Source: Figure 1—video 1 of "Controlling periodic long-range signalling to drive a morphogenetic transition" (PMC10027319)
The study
The authors image starved Dictyostelium cells, which communicate by relaying cAMP, a chemoattractant, as they pass from single-cell to multicellular life. They combine live imaging, optogenetics, physical blocks and mathematical models to ask how the signal is generated and how it relates to cell movement.

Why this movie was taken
It is the low-magnification overview of an unperturbed population. AX3 cells express the cAMP sensor Flamindo2 from the act5 locus; its fluorescence is inverse to internal cAMP, so darker means higher cAMP. Brightness can also rise where cells crowd together. There is one greyscale panel. Cells were plated on agar at about 4,000 to 5,000 per mm², and a slab was placed cell-face-down on glass under silicone oil at 22°C. Imaging was widefield with a 10× objective; the large field is probably stitched from tiles. One image per minute; the printed clock (h:min:s) gives time since starvation, 02:01:00 to 08:00:00. Scale bar 2 mm.

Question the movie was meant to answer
How do cAMP signalling and the distribution of cells change across the population during the hours after starvation, if at all?

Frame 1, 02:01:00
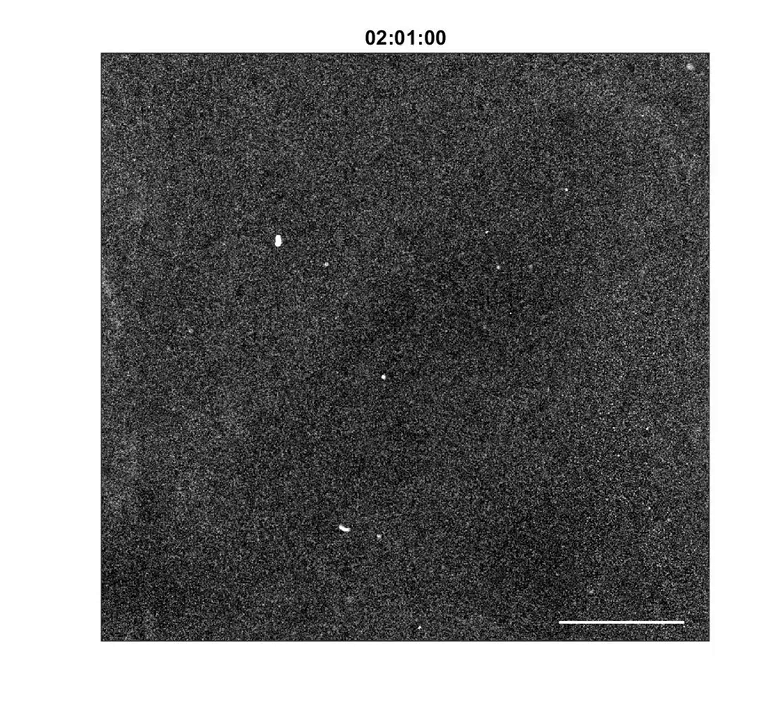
This is a lawn of roughly 400,000 *Dictyostelium* amoebae (from the plating density and the field, nearly 1 cm across), two hours after losing their food. Starvation is known to switch on the genes for a relay: extracellular cAMP binds the receptor cAR1, adenylyl cyclase ACA makes more cAMP inside the cell, and most of it is secreted to excite the neighbours. Receptor adaptation then shuts synthesis off while phosphodiesterase clears the signal, so each cell is briefly refractory and the pulse travels outward as a wave. Cells crawl up the front of each wave, towards its source, and eventually gather into mounds. Flamindo2 dims as internal cAMP rises, so a wave should pass as a dark band, whereas gathering cells should brighten the places where they crowd. The movie can therefore follow signal and cell distribution together.

For now the population looks unpatterned. Cells form a fine, nearly even grain, with no dark bands, rings or spirals and no streams or mounds, as expected if the relay machinery is still being built. Individual cells could still be pulsing weakly, which this magnification would miss. The broad, faint shading is probably uneven illumination, and one frame cannot show that it is cAMP. The few intense spots are probably clumps or debris.

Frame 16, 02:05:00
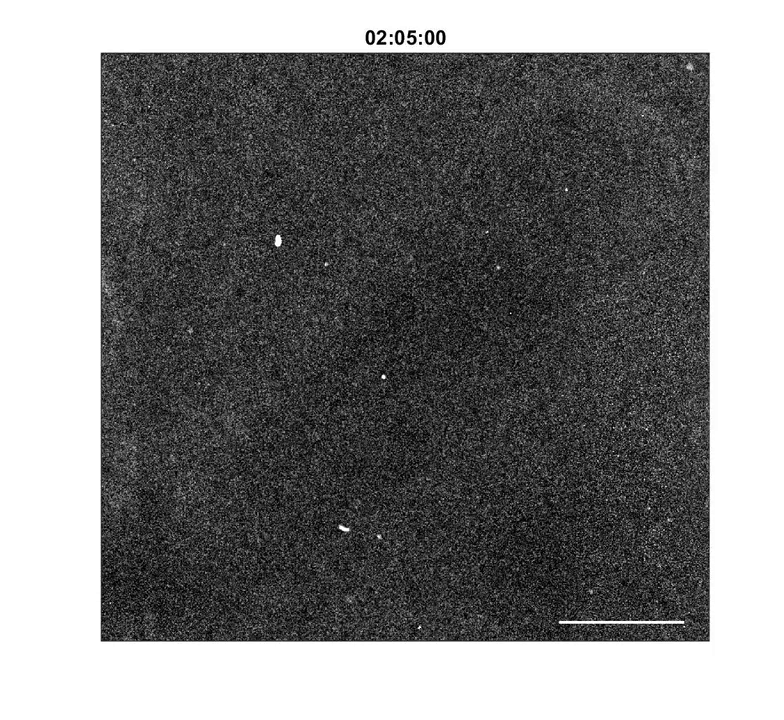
The amoebae have not visibly begun coordinated cAMP signalling, and they remain evenly spread. No dark band crosses the lawn in these four minutes, and no patch of cells dims and recovers together. The faint, broad shading stays in place, whereas established *Dictyostelium* waves typically travel a few hundred micrometres per minute and would have moved about a millimetre. This supports reading the shading as uneven illumination or cell density rather than a relayed pulse. The brightest spots also stay put, consistent with inert clumps or debris.

The quiet probably means that too few cells yet have enough cAR1 and ACA to excite their neighbours, so any local release of cAMP would die out before spreading. Four minutes is shorter than a typical early wave interval, however, so rare pulses could be missed. Individual cells may well be crawling, but without a shared gradient their movements would not gather them.

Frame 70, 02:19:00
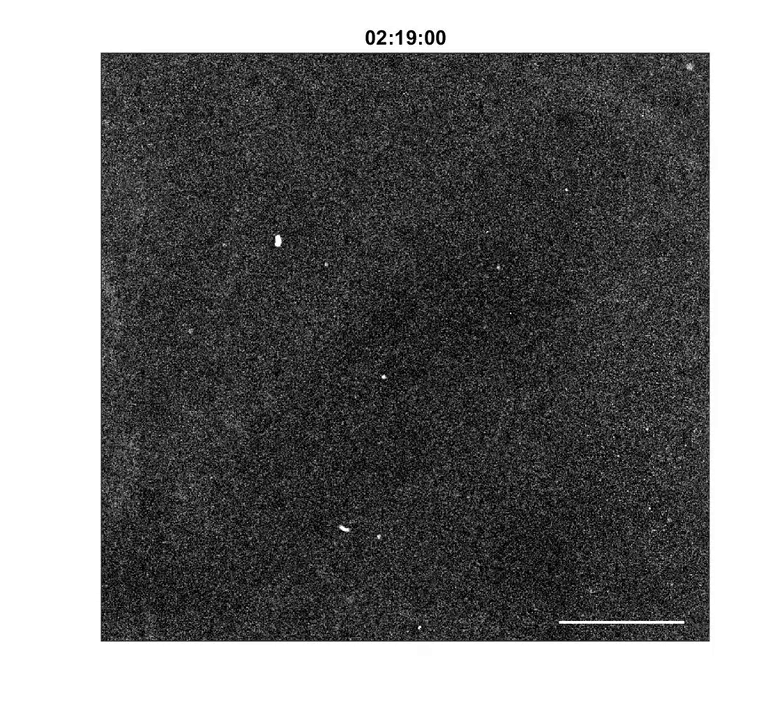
The amoebae still show no coordinated cAMP signalling and have not begun to gather. Over the last few minutes no dark band travels through the lawn, and no patch dims and recovers as a pulse would make it do. The darker areas, including a small patch near one edge, keep their positions, so they more likely reflect local cell density or illumination than relayed cAMP. The grain of cells stays even, with no streams or clusters.

The whole lawn looks slightly dimmer than at 02:05. Because the change is broad and has no moving front, it is not a wave. Photobleaching or a small focus change could cause it, and a slow rise in resting cAMP cannot be excluded from brightness alone.

The cells are probably still building up their receptors and cyclase, so any local pulse fades before recruiting enough neighbours to spread. Weak, isolated pulses would be hidden in the grain.

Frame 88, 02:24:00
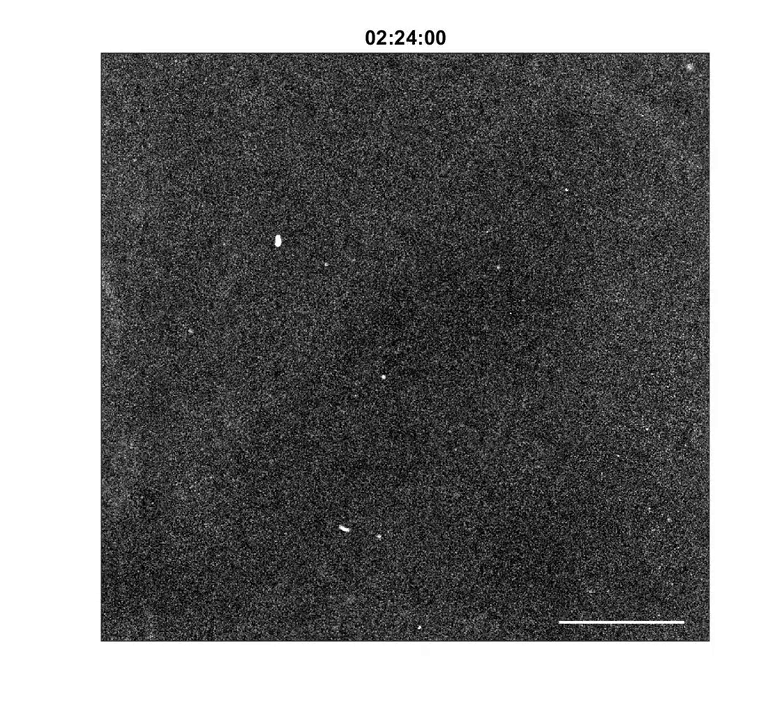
The amoebae remain in the pre-signalling state, with no visible relay and no gathering. At one image per minute, a pulse that raises internal cAMP for a few minutes should appear in consecutive frames, yet no patch of the lawn dims and recovers. A faint, curved brighter band near one corner resembles a wave outline, but it holds its position throughout, so it more likely reflects local cell density or uneven illumination than cAMP. The whole lawn brightens by about 16% in a single minute at 02:20, cancelling the slow dimming seen up to 02:19. Cells scattered over nearly a centimetre could not lower their cAMP together so abruptly without a wave, so this is almost certainly a rescaling of the image, and overall brightness here cannot report resting cAMP.

The cells are still evenly spread, as expected if any crawling lacks a shared direction. Underneath, they are probably still accumulating cAR1 and ACA, and phosphodiesterase may be clearing stray cAMP before it can excite enough neighbours. Weak or single-cell pulses would still be lost in the grain.

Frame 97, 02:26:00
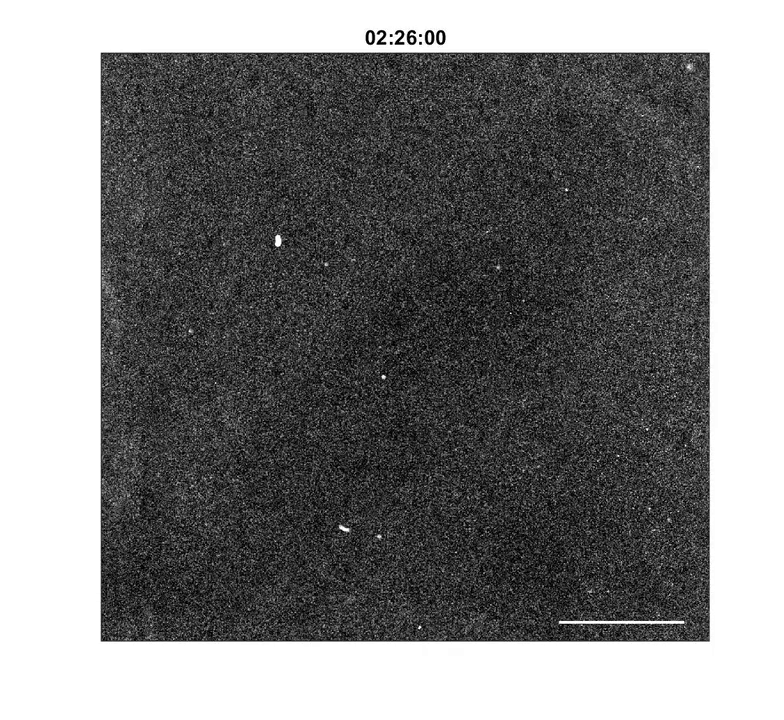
The amoebae did not visibly change their signalling or spacing over these two minutes: no patch of the lawn dims as a group, no dark band advances, and the grain of cells stays even, without clusters or streams. The broad darker region through the middle keeps its place and outline from minute to minute. A relayed pulse would have shifted by several hundred micrometres at typical wave speeds, so density or illumination remains the better explanation.

Two minutes is too short to rule out rare pulses, but with the quiet since 02:01 it fits a population still below the threshold for relay. Any cAMP that single cells release is probably diluted and degraded before enough neighbours respond, leaving cells without a shared gradient to follow.

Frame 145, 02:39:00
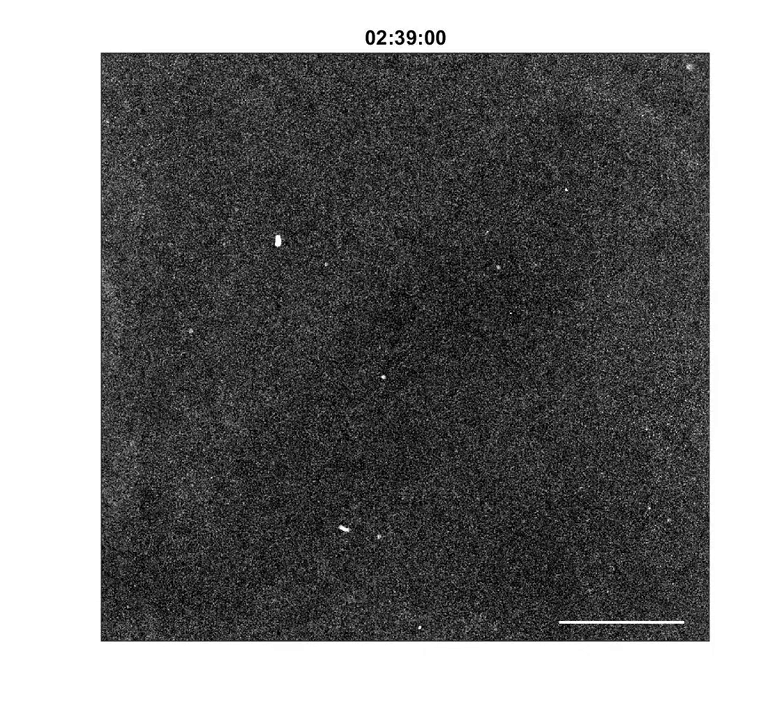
The amoebae still show no population-wide cAMP relay and have not begun to gather. In none of the minutes since 02:26 does a group of cells dim and recover, and no dark band advances. The darker central region keeps its place and outline, as it has since the start, so it still reads best as density or illumination. The grain stays even, so the cells have not been drawn toward any shared source.

Early waves in other *Dictyostelium* populations recur about every eight minutes (PMC6478855). The lawn has now been quiet for nearly forty minutes, about five such cycles, so it has no pulsing that reaches millimetre-sized groups of cells, though single-cell or very weak pulses could be lost in the grain. Probably the cells are still raising cAR1 and ACA levels, and secreted cAMP is being diluted and degraded faster than neighbours can amplify it.

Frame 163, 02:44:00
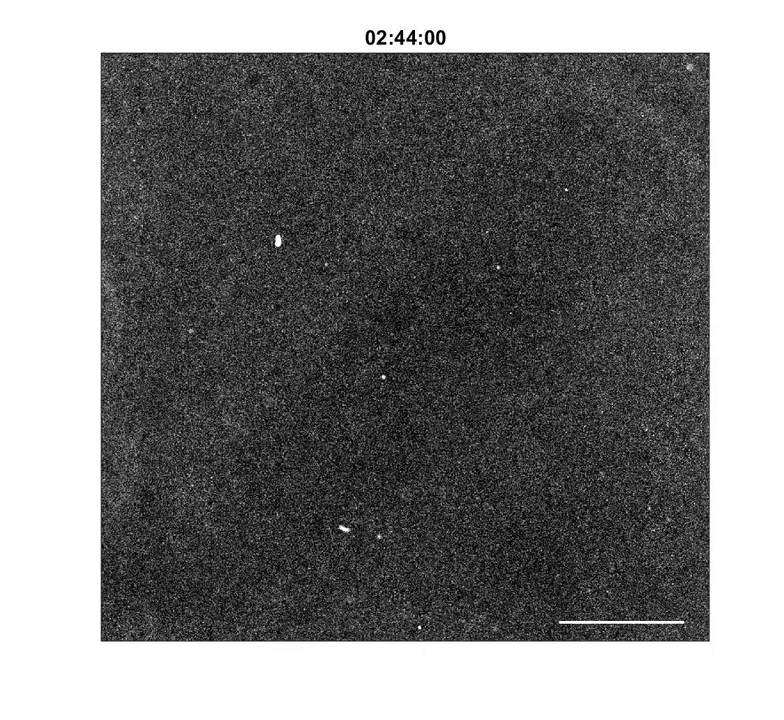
The amoebae did not visibly change their signalling or spacing over these five minutes. No group of cells dims and recovers from one minute to the next, no dark band advances, and the grain stays even. The central dark region and the curved brighter band near one corner both hold their places, so neither behaves like relayed cAMP. The lawn brightens everywhere by about 8% in one minute at 02:40, as it did at 02:20; a step with no front is an image rescaling, not a shared fall in cAMP.

With the minutes since 02:01, this makes more than forty minutes of quiet, several cycles of a typical early wave in other *Dictyostelium* populations. That strengthens the case that the field has no pacemaker yet, although a purely local or single-cell one would escape notice. Most cells are probably still not excitable enough to amplify a neighbour's cAMP, and with no travelling gradient to orient them, any crawling leaves the population evenly spread.

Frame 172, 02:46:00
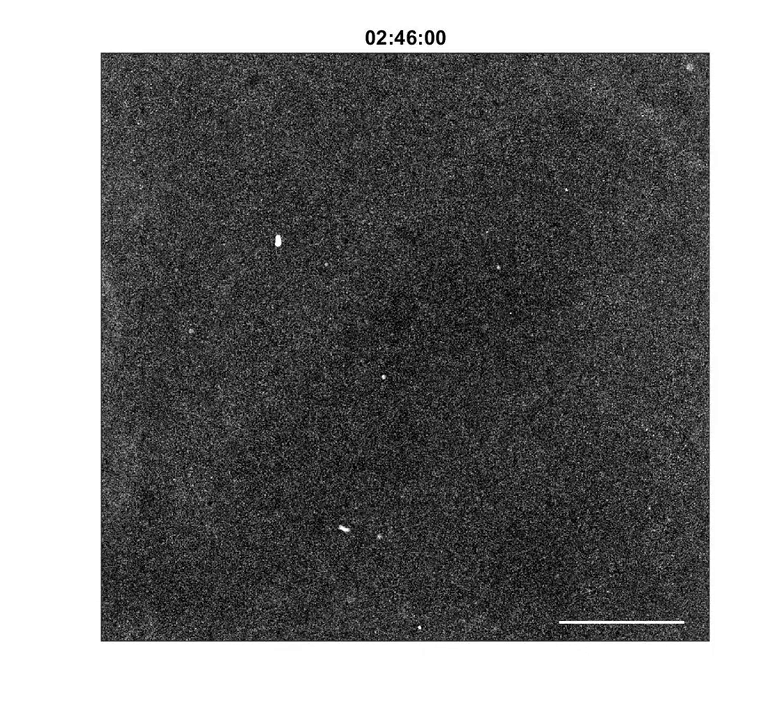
The amoebae did not visibly change their signalling or spacing over these two minutes. No group of cells dims together from one minute to the next, the edge between the darker centre and the brighter flank does not advance, and the grain shows no new clusters or streams. A relayed pulse at typical *Dictyostelium* speeds would have shifted that edge by several hundred micrometres, so it still reads best as density or illumination rather than a cAMP front.

The quiet now runs unbroken for about forty-five minutes, several times a typical early wave interval in other populations, which argues firmly against a pacemaker whose waves cross this field. Probably most cells still lack enough cAR1 and ACA to amplify a neighbour's release, although weak or single-cell pulses would remain hidden in the grain.

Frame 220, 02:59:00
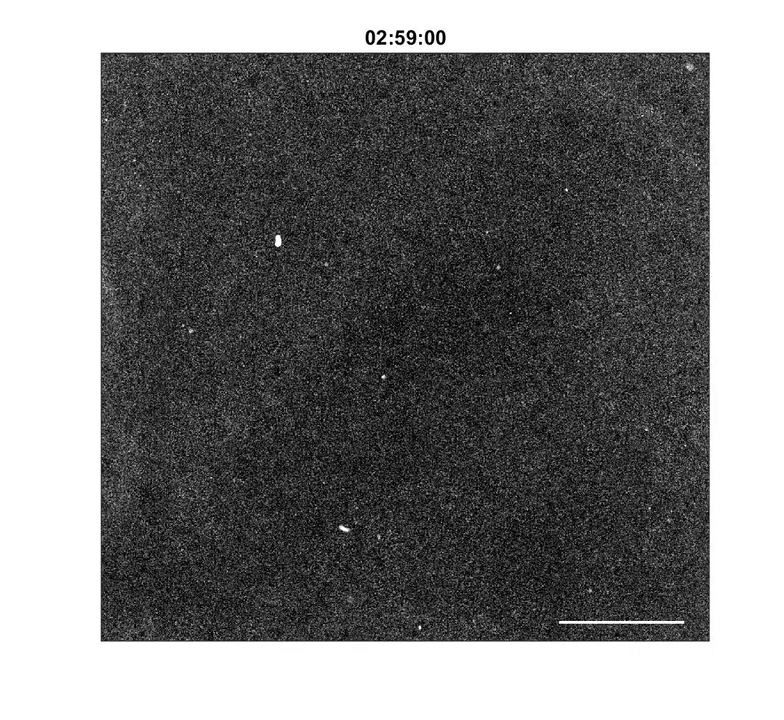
The amoebae still show no population-wide cAMP relay as they reach three hours of starvation, and they have not begun to gather. In none of the minutes from 02:46 to 02:59 does a group of cells dim and recover, and no dark band advances. The darker centre keeps its place, and the grain stays even, without streams or clusters. The lawn is slightly dimmer than at 02:46, but it sagged in the same way before the brightness steps at 02:20 and 02:40 and the change has no front, so it does not suggest rising cAMP.

In other *Dictyostelium* populations, field-wide waves often appear only after about four hours, as cAR1 and ACA accumulate, so this silence is not unusual. Most cells are probably still too weakly excitable to pass a neighbour's signal on, although pulses confined to single cells would be lost in the grain.

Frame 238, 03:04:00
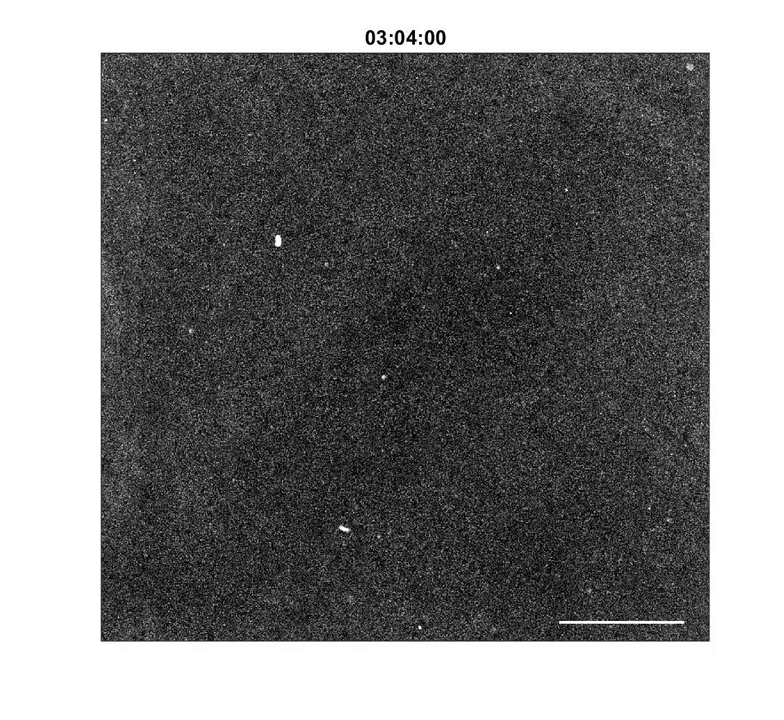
The amoebae did not visibly change their signalling or spacing over these five minutes. From each minute to the next, no group of cells dims and recovers, no dark band advances, and the darker centre keeps its outline. The grain stays even, so any crawling has not yet gathered the cells. At 03:00 the lawn brightens everywhere by about 9% in one minute, the third such step at a twenty-minute interval, so it reflects how the images were scaled and says nothing about resting cAMP.

The quiet now runs unbroken from 02:01 for about an hour, several times a typical early wave interval in other *Dictyostelium* populations. The field therefore still has no working pacemaker just past three hours, although local or single-cell pulses could be missed. Most cells probably remain below the excitability needed to pass on a neighbour's cAMP.

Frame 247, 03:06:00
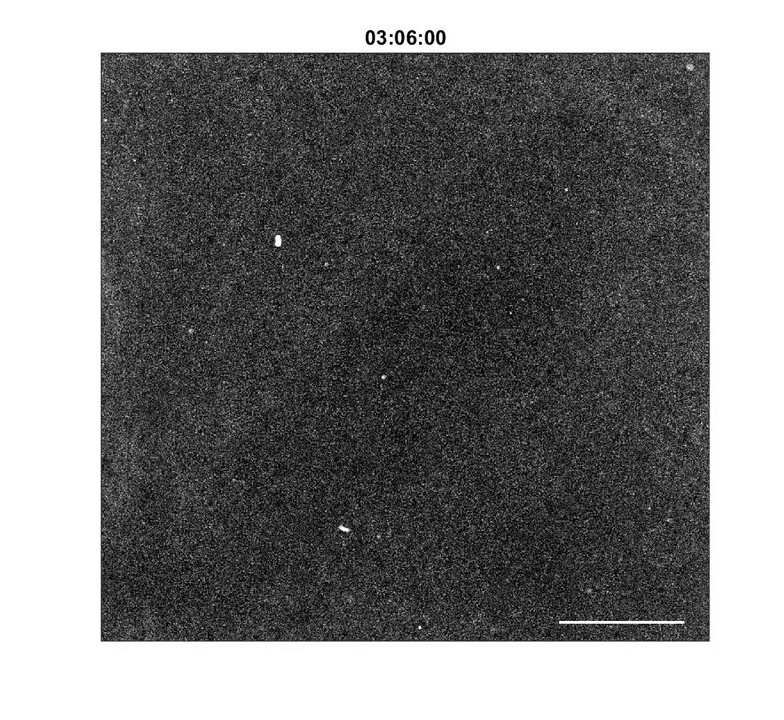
The amoebae did not visibly change their signalling or spacing over these two minutes. From 03:04 to 03:06 no group of cells dims together, the margin of the darker centre does not advance, and the grain stays even, without new clusters or streams. The small differences in shading between neighbouring minutes are no larger than the usual flicker, so they do not show a rise in cAMP.

The quiet has now lasted since 02:01, far longer than a typical early wave interval in other *Dictyostelium* populations, so no pacemaker yet sends waves across this field, though very local or single-cell pulses remain possible. Most cells probably still cannot amplify a neighbour's cAMP strongly enough to pass it on, so they have no shared gradient to follow.

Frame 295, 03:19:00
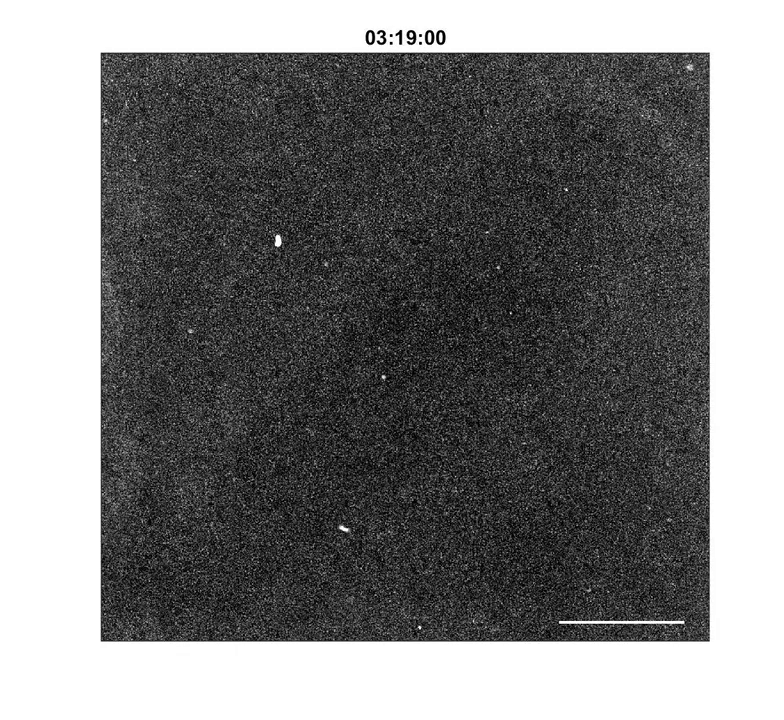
The amoebae still show no population-wide cAMP relay and have not begun to gather. In none of the minutes from 03:06 to 03:19 does a group of cells dim and recover, no dark band advances, and the darker centre keeps its place. The grain stays even, so the cells have not been drawn toward any shared source.

The lawn looks slightly dimmer than at 03:06, but the change is broad and has no front. It repeats the slow sag that came before each abrupt brightening at 02:20, 02:40 and 03:00, so it belongs to the image scaling and gives no sign of rising resting cAMP.

Most cells probably still make too little cAMP in response to a neighbour's release to carry the signal onward. A millimetre-sized patch dimming by a few percent should have stood out, so any pulses now are smaller or weaker than that.

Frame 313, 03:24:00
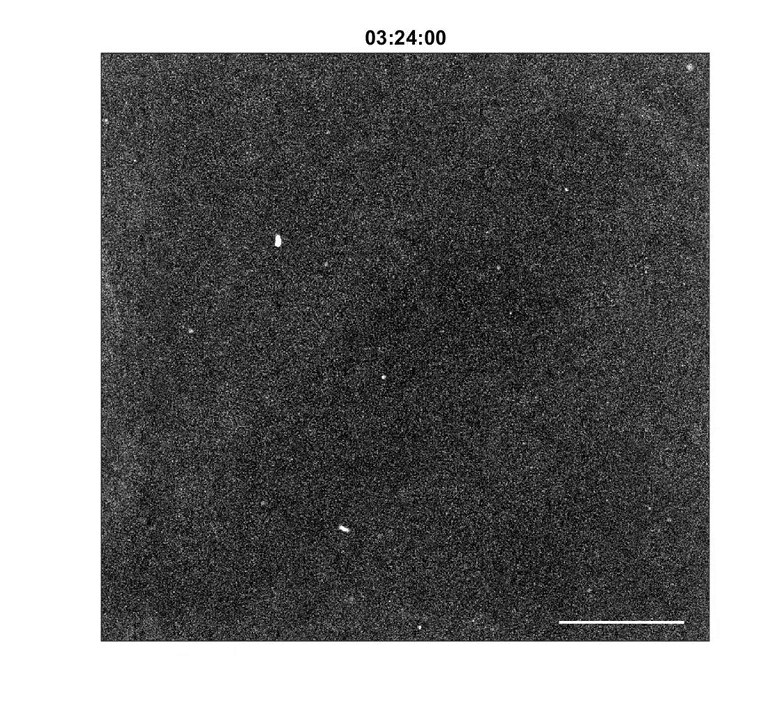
The amoebae did not visibly change their signalling or spacing over these five minutes. From each minute to the next, no dark band advances and the darker centre keeps its outline. The lawn brightens everywhere by about 7% in one minute at 03:20, another of the twenty-minute rescaling steps, so overall brightness again cannot report resting cAMP. Cells near one margin look about 1% dimmer until 03:22, but this coincides with the step and is too weak to count as a pulse. One or two faint specks become visible within the even grain, but the cells around them neither thin out nor form streams, so they are more likely debris or small clumps than the start of gathering.

The quiet now runs from 02:01 for well over an hour, so the field still has no evident pacemaker. Most cells are probably still too weakly excitable to relay a neighbour's cAMP, though local or single-cell pulses could go unseen.

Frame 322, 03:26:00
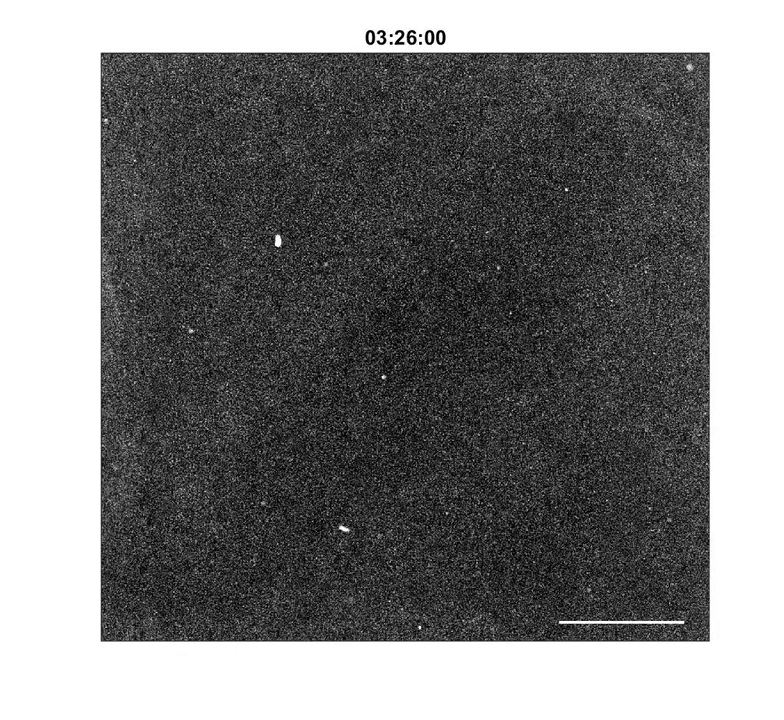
The amoebae did not visibly change their signalling or spacing over these two minutes. From 03:24 to 03:26 no group of cells dims together behind a moving front, the darker centre keeps its outline, and the grain stays even, without streams or clusters. The cells away from the centre look very slightly dimmer by 03:26, but the change is diffuse and no larger than the usual flicker between minutes, so it is not evidence of rising cAMP.

The clear quiet now extends back to 02:01, which again argues against a pacemaker whose waves cross this field. Most cells probably still respond too weakly to a neighbour's cAMP to pass it on, although local or single-cell pulses could remain hidden in the grain.

